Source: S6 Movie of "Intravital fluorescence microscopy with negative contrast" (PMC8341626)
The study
The authors image the bone marrow and lymph nodes of living mice by two-photon microscopy. A fluorescent tracer that cannot enter cells fills the blood or lymph vessels and the fluid between cells, so that unlabelled cells show up as objects without signal (negative contrast). They test what can be seen and measured this way.

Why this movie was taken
It is one of the examples of time-lapse imaging of cell behaviour in the bone marrow, here of the skull (calvarium) of an anaesthetised mouse, apparently wild-type C57BL/6. The tracer is a fluorescent dextran (10 or 70 kDa) given intravenously; the exact dye for this movie is not stated. The grey scale appears inverted: cells look bright, and dye-filled spaces (blood vessels and the fluid between cells) look dark. No cell type is specifically labelled. The red arrow was added by the authors to mark the region of interest. Single panel, 30 s per frame, 10 min in total; image size 105 x 82 µm.

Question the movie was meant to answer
Can the behaviour of individual unlabelled marrow cells be followed over time, and what, if anything, happens in the region marked by the arrow?

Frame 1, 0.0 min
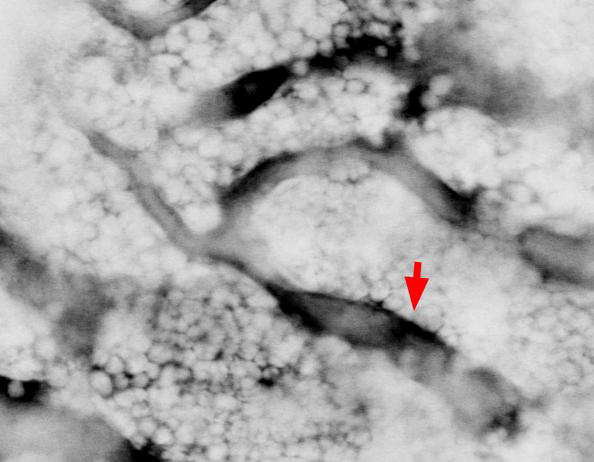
The marrow of the skull makes blood cells in packed cords between thin-walled sinusoids, the wide venous capillaries through which mature cells leave for the circulation. Sinusoidal endothelium is known to be leaky, so the injected dextran passes from plasma into the fluid around the marrow cells but cannot cross intact cell membranes. Every cell is therefore outlined by the tracer it excludes, and here rounded haematopoietic cells are separated by thin dextran-filled seams, with wider fluid pockets in the loosely packed cluster below the central sinusoid. Lineage cannot be read from this contrast.

The sinusoids branch and rejoin around the cords. Many stretches of lumen have intermediate signal with a more dextran-rich margin, as expected if fast red cells, which exclude dye, blur together in the core and leave plasma along the wall. Other segments are nearly pure plasma, probably with few red cells or slow flow. A round cell stands out sharply in one such pocket at the tissue's lower left edge, so it was probably slow or held in place during the scan.

The arrow marks a plasma-rich stretch of sinusoid wall bordering a dense cord. No cell is clearly crossing there yet; the series will test whether cells at this boundary move, adhere or migrate through the endothelium.

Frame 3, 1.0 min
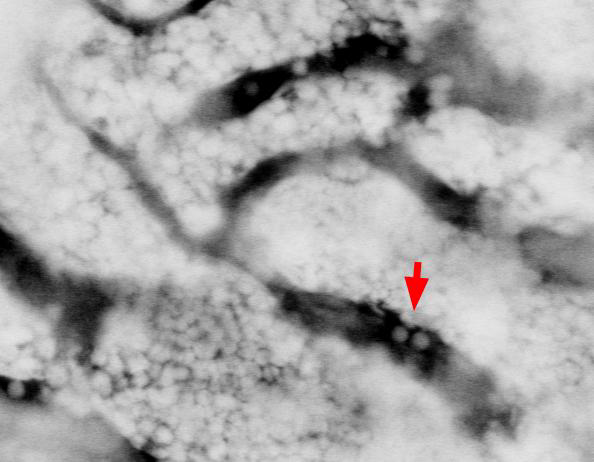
Two round, dextran-excluding cells now lie side by side in the sinusoid lumen under the arrow, just inside the wall. They are sharp and circular, so they were slow or held during the scan, unlike the blurred red cells in flow. Half a minute earlier the plasma margin a few micrometres along the wall, toward the branch point, had been notched where cells of the cord press on it; that edge is now ragged, with dextran reaching between the cells. This would fit cells beginning to pass through the endothelium, but no cell is seen straddling it. The pair could equally have arrived with the blood. A change of focal plane is just as plausible, because marrow cells across the whole field have changed and softened their outlines in the same half minute. At about 3 µm across in this slice they are small, perhaps reticulocytes or the caps of larger cells.

Plasma signal has also risen in several other sinusoids, so red-cell traffic may have thinned, though focus could contribute. The single cells in the upper and lower-left plasma pockets have stayed put for a minute, supporting arrest or stagnant flow there.

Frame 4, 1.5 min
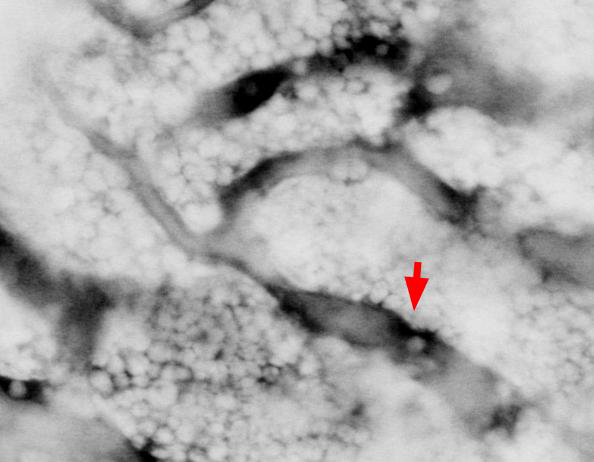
One of the two cells has left the imaged plane and the other remains beside the arrowed wall, a little over a micrometre from where the nearer of the pair sat, if it is the same cell. Red cells in calvarial sinusoids have been measured at about 0.2 mm/s (PMC7156750), so a freely carried cell would cross this field in about half a second. The survivor is therefore probably tethered to endothelium or sheltered in slow plasma. Its partner may have been swept away or slipped out of focus; tissue detail shifted again across the field.

Red-cell traffic seems to have picked up around it: the lumen on both sides has returned to intermediate signal with a thin plasma margin, leaving a smaller plasma-rich pocket at the cell. Several other sinusoids lose their extra plasma signal in the same half minute, so the swing was brief and field-wide, and focus may have made part of it. If flow did rise, shear may have helped dislodge the partner.

The ragged stretch of wall is smooth again, with small round cells just outside it. That could be a brief gap resealing, but a focus change is as likely, so the case for transendothelial passage is weaker. The lower-left cell has not left its pocket, supporting slow or stagnant plasma there.

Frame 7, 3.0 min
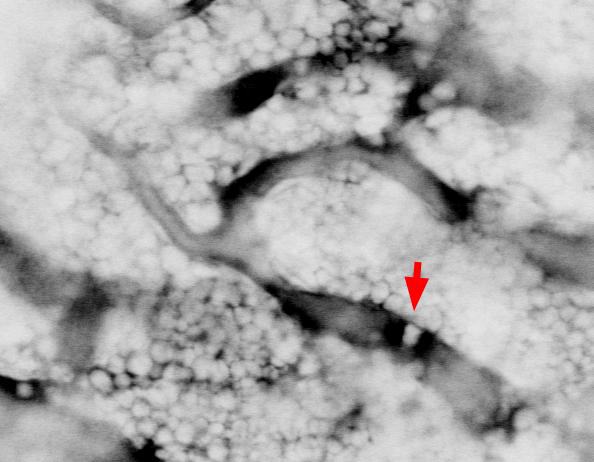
A cell or cell process now projects from the arrowed sinusoid wall into the lumen, which strengthens the case for passage through the endothelium. The rounded luminal cell is no longer recognisable at 2.0 min. Instead, a small, irregular dextran-excluding body appears at the wall, then enlarges into the lumen until by 3.0 min it is a lobed column about 4 µm long, still touching the cord side. That order fits a marrow cell squeezing outward, as in intravasation, where the cytoskeleton pushes a leading part through a narrow pore. Marrow cells along this wall keep their outlines from 2.0 to 3.0 min, so the growth is unlikely to be a focus effect. The plane did change between 1.5 and 2.0 min, however, so the earlier round cell could have moved to the wall and flattened there unseen.

Plasma-rich pockets flank the body while the blurred stream persists beyond them, so it probably deflects red cells and shelters slow plasma. Holding this position for about a minute implies anchorage. The lower-left cell, by contrast, has crept about 1 µm along its vessel since 1.5 min while its marrow neighbours stayed still, so it is slowed or loosely held, not fixed.

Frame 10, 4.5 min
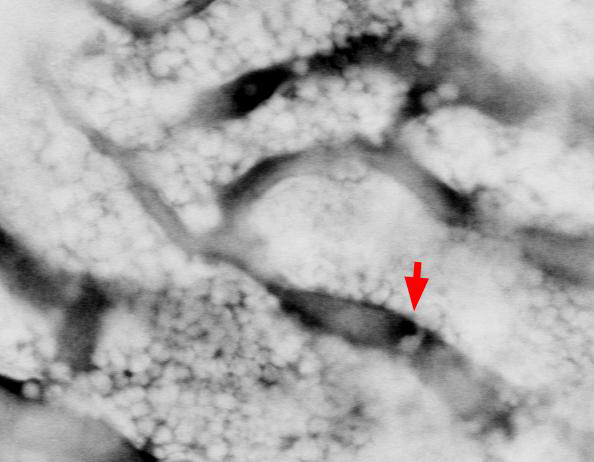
The cell at the arrowed wall now sits deeper in the lumen but still appears attached to its cord side by a narrowing tail. By 3.5 min the lobed column has become a teardrop, its broad end toward the stream. By 4.0 min the tail has thinned while marrow detail stays sharp, and by 4.5 min it is only a faint strand, with dextran-rich plasma filling more of the space beside the wall and the body rounding up near the opposite side. Its bulk advances about 2 µm in 1.5 min, far too slowly for a cell carried by flow.

This sequence suits late intravasation: most of the cell is through and its rear is probably still held in the endothelial pore or by adhesion. A blood-borne cell dragged out on a membrane tether would look similar, and no pore is resolved. Marrow detail softens across the field at 4.5 min, so focus may exaggerate the last step of thinning, but not the narrowing already seen at 4.0 min.

The lower-left cell keeps creeping, about another 1 µm along its vessel, toward the tip of its plasma pocket.

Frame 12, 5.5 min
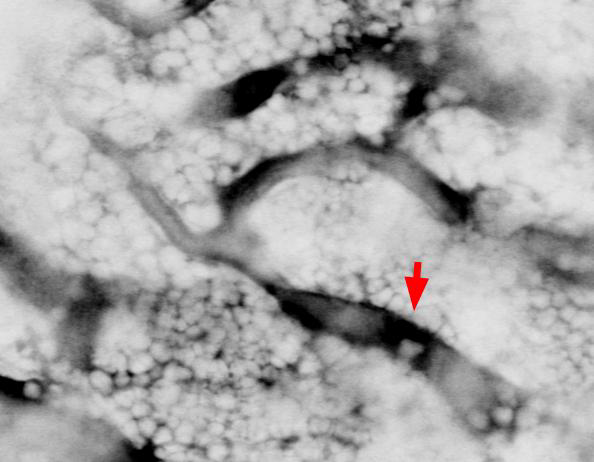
The cell has let go of the arrowed wall and now rests against the opposite side of the sinusoid. By 5.0 min its faint tail is gone and dextran-rich plasma runs unbroken between cell and wall, while the body is two-lobed. Marrow detail is sharp again by then, so the gap is not just blur. By 5.5 min it is a compact, angular body about 4 µm across, with some 3 µm of plasma behind it. This fits a rear released and pulled in, the last step expected of intravasation, though a tail slipping out of focus would look the same.

Release has not meant departure. The stream has not carried it off in the half minute since, so adhesion to the far endothelium, or a hold outside this plane, probably keeps it there. It may even have been anchored on that side all along, with the earlier strand as its retracting tip.

Sharp, round cells now appear at the far end of this segment, where it leaves the plane, and the faint cell in the large upper plasma pocket fades from view. Focus may explain both. The lower-left cell has reached the tip of its pocket and stops creeping.

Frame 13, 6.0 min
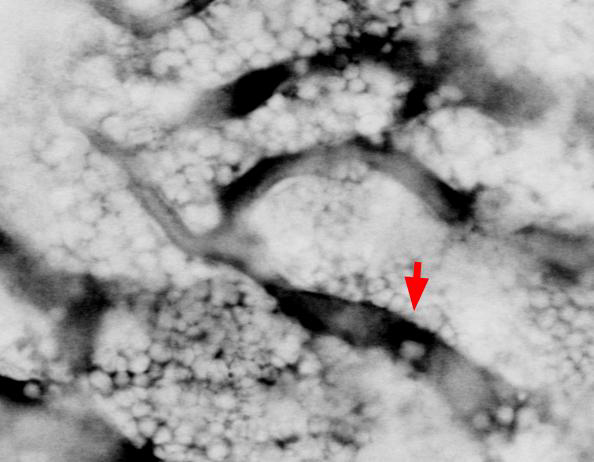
The freed cell is still held in the sinusoid opposite the arrowed wall, and its outline has smoothed. The pointed end of half a minute ago has been drawn in to leave a blunt oval, shifted by about half a micrometre, with dextran-rich plasma still separating it from the arrowed wall. Such smoothing fits a cell relaxing its cortex after the stretching of the previous minutes, as expected once a trailing end has been pulled in, although a slightly different slice through it could look similar. Dextran undercuts one side of the cell, leaving a narrow bridge to the far wall on the other, so it is probably held by a small adhesive patch, partly out of this plane.

Blurred red-cell signal persists on both sides, so flow probably continues around it. Two round cells at the far end of the segment hold their places, and so does the lower-left cell. Dextran signal steps up slightly in cords and sinusoids alike while marrow cells keep their outlines. A simultaneous rise everywhere is more likely a change in imaging brightness than new leakage.

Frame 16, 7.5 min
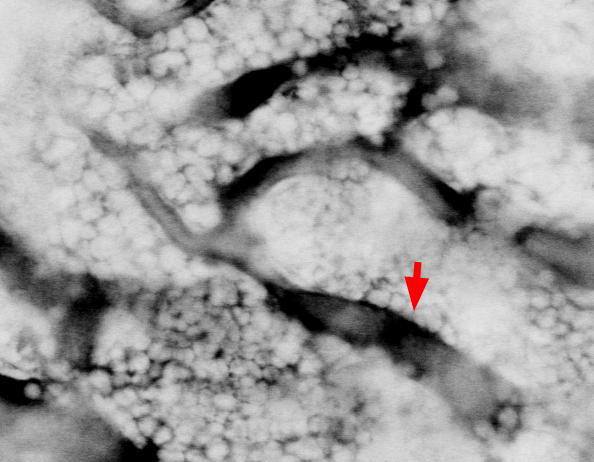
The cell that had been held against the far wall leaves the imaged plane, and blood flow reclaims its place, which would complete an entry into the circulation if it did come from the cord. At 6.5 min it is smaller and fainter, with dextran-rich plasma on more of its edge. By 7.0 min it is gone and blurred, intermediate red-cell signal spreads into the plasma pocket it had sheltered. The fading suggests its last attachment loosened, or that it slid above or below the plane, before the stream took it. No frame catches it travelling, so release into flow is inferred.

Marrow cells across the field keep their outlines from 6.0 to 7.5 min, so a shift of the whole plane is unlikely to explain the loss. The arrowed wall is smooth with an unbroken plasma margin, so no lasting gap is visible. A small rounded bump on the far wall, near where the cell had rested, may be another cell, endothelium or a remnant of its contact.

At the far end of the segment one round cell stays, ringed by dextran, and the lower-left cell persists.

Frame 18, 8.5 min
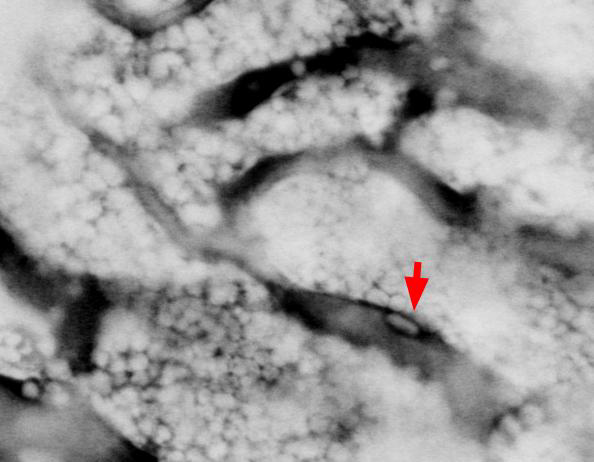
A new cell appears in the plasma layer beneath the arrow, and its size suggests a red cell. The wall there is bare at 8.0 min. Half a minute later a sharp, elongated oval about 6 by 3 µm lies along it, excluding dextran evenly from end to end. The length fits a mouse erythrocyte, and a disc tilted almost edge-on would give this narrow profile, but no dimple is resolved, so a stretched leukocyte is not excluded. Its sharpness means it was slow or held during the scan, and its long axis follows the vessel, as expected of a disc lying in the flow.

A thin dextran seam separates it from the wall and nothing bridges to the cord, so it more likely came with the blood than through the endothelium, though a crossing shorter than 30 s would be missed. Around it the plasma pocket has given way to blurred red-cell signal, while the side branch to the left has become more plasma-rich. Red cells may have been redistributed between vessels, but marrow detail softens across the field at the same moment, so a change of plane could have produced both changes and brought the oval into view.

Several round cells line the far end of the segment, and the lower-left cell remains.

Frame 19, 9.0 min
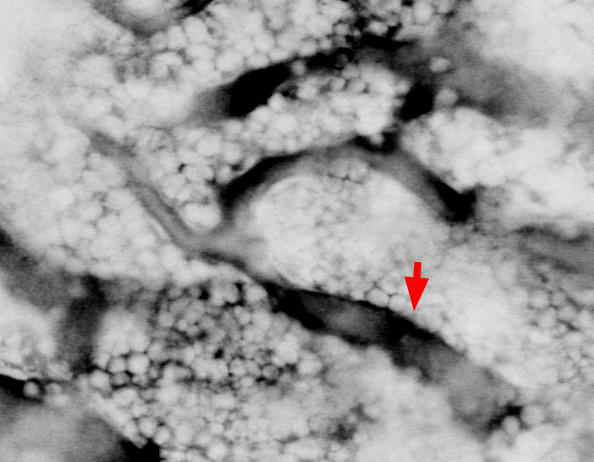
The probable red cell under the arrow is gone within 30 s, and dextran-rich plasma fills its place along a smooth wall, with no tail or bump. A brief stay with no link to the cord contrasts with the earlier cell, which took minutes to draw out and detach, and would fit a blood-borne cell that paused in slow plasma near the wall. Marrow detail sharpens across the field as it vanishes, however, so the cell may simply lie outside the restored plane, and its hold on the endothelium cannot be judged.

In the sinusoids to the left, the plasma-rich side branch and its feeder return to about the signal they had at 8.0 min, so their change at 8.5 min was a one-frame swing. Red cells could have left and re-entered them, since uneven sharing of red cells at branch points is known in microvessels, but the change of plane is the simpler cause. The loose marrow cluster beside them shows sharper cells and more dextran-rich gaps for the same reason, with no need for new leakage. The lower-left cell stays put.

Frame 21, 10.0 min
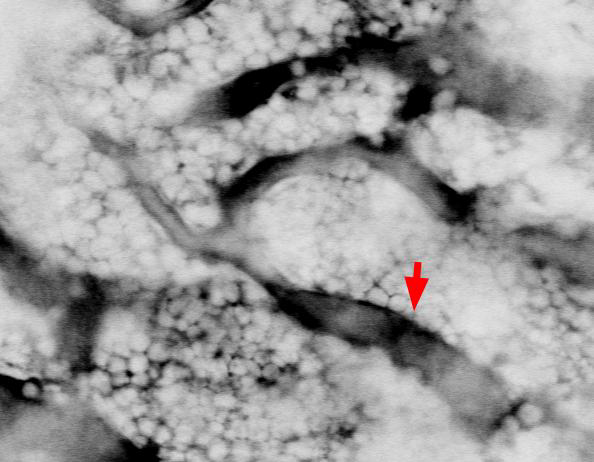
The arrowed sinusoid settles back to ordinary perfusion, and no further cell crosses or sticks to its wall in this last minute. Blurred, intermediate red-cell signal gradually spreads into the plasma pocket under the arrow, leaving a thinner dextran-rich layer along a smooth wall. Most other sinusoids keep their dextran signal over the same minute, so general dimming does not explain it; red-cell traffic has probably recovered there, with some help possible from focus. The wall shows no plume of dextran or lasting notch, consistent with any earlier pore having closed, but a pore that small would not be resolved.

The marrow cells bordering this wall keep their places, as do the round cell at the far end of the segment and the lower-left cell, so those two are probably adherent or in stagnant plasma. Against these stable neighbours, the cell that stretched from the wall, detached and vanished remains the one good candidate for intravasation in ten minutes. Its identity and its actual passage through endothelium stay unproven.

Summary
Marrow cells are packed in cords between sinusoids, whose thin endothelium is the gateway to the blood. Dextran fills plasma and the fluid between cells, so every intact cell is outlined by exclusion. Fast red cells blur into intermediate signal, while slow or held cells appear sharp.

The cords kept their general arrangement for ten minutes, and most change was in the vessels. At the arrowed wall, two small round cells appeared in the lumen at 1.0 min and one remained at 1.5 min, while the focal plane was unsettled. From 2.0 to 3.0 min, with marrow detail steady, a body grew from the wall into the lumen. It became a teardrop at 3.5 min, trailed a thinning tail until 4.5 min, and was separate from the wall by 5.0 min. It rested against the far side, smoothed its outline at 6.0 min and was gone by 7.0 min. A probable red cell lay along the wall only at 8.5 min, when the plane shifted briefly. By 10.0 min the wall was smooth and blurred red-cell flow had spread back beneath it.

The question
Partly. Individual unlabelled cells can be followed when they are slow and well outlined: the cell at the arrow for about four and a half minutes, moving roughly 1 µm per minute, and the lower-left luminal cell throughout, which crept between 2 and 3 µm in the first 4.5 min and then held. Fast cells blur, and tightly packed cord cells are hard to track through small focus shifts, the clearest at 1.0, 4.5 and 8.5 min.

At the arrow, a cell stretched from the wall (2.0–3.0 min), drew out a tail (3.5–4.5 min), detached (5.0–5.5 min) and disappeared (7.0 min). Focus was steady while it grew and while it disappeared, so a shift of the whole plane explains neither. Intravasation is the best reading. However, no frame shows the cell straddling endothelium, which is unlabelled, and 30 s sampling of one plane leaves a tethered blood-borne cell possible. Its lineage remains unknown, and the direction of flow cannot be read from these frames.

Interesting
1. The emerging body was only about 4 µm across and was drawn out on a tail. It could be a reticulocyte, the cap of a leukocyte, or a megakaryocyte fragment, although no large parent cell is evident beside it. Megakaryocytes are known to enter marrow sinusoids mostly as large protrusions (PMC6211653), which this small body does not resemble. Confidence in its identity is low. Volume imaging with erythroid, neutrophil and CD41 reporters plus labelled endothelium would decide.

2. After leaving the arrowed wall, the body stayed on the far side for at least a minute (5.5–6.5 min), although red cells in calvarial sinusoids move at about 0.2 mm/s (PMC7156750), suggesting adhesion before release. Confidence is moderate that it was held, low that adhesion molecules did it. Blocking integrins or selectins while measuring dwell times would test this.

3. Plasma-rich pockets persisted beside blurred red-cell streams, and the pocket under the arrow was present before the cell appeared. Low shear there could favour crossing or retention, as the long-lived, slowly creeping lower-left cell hints. Confidence is moderate for the pockets, low for the link. Labelled red cells and fast line scans could map velocity against many crossing sites.

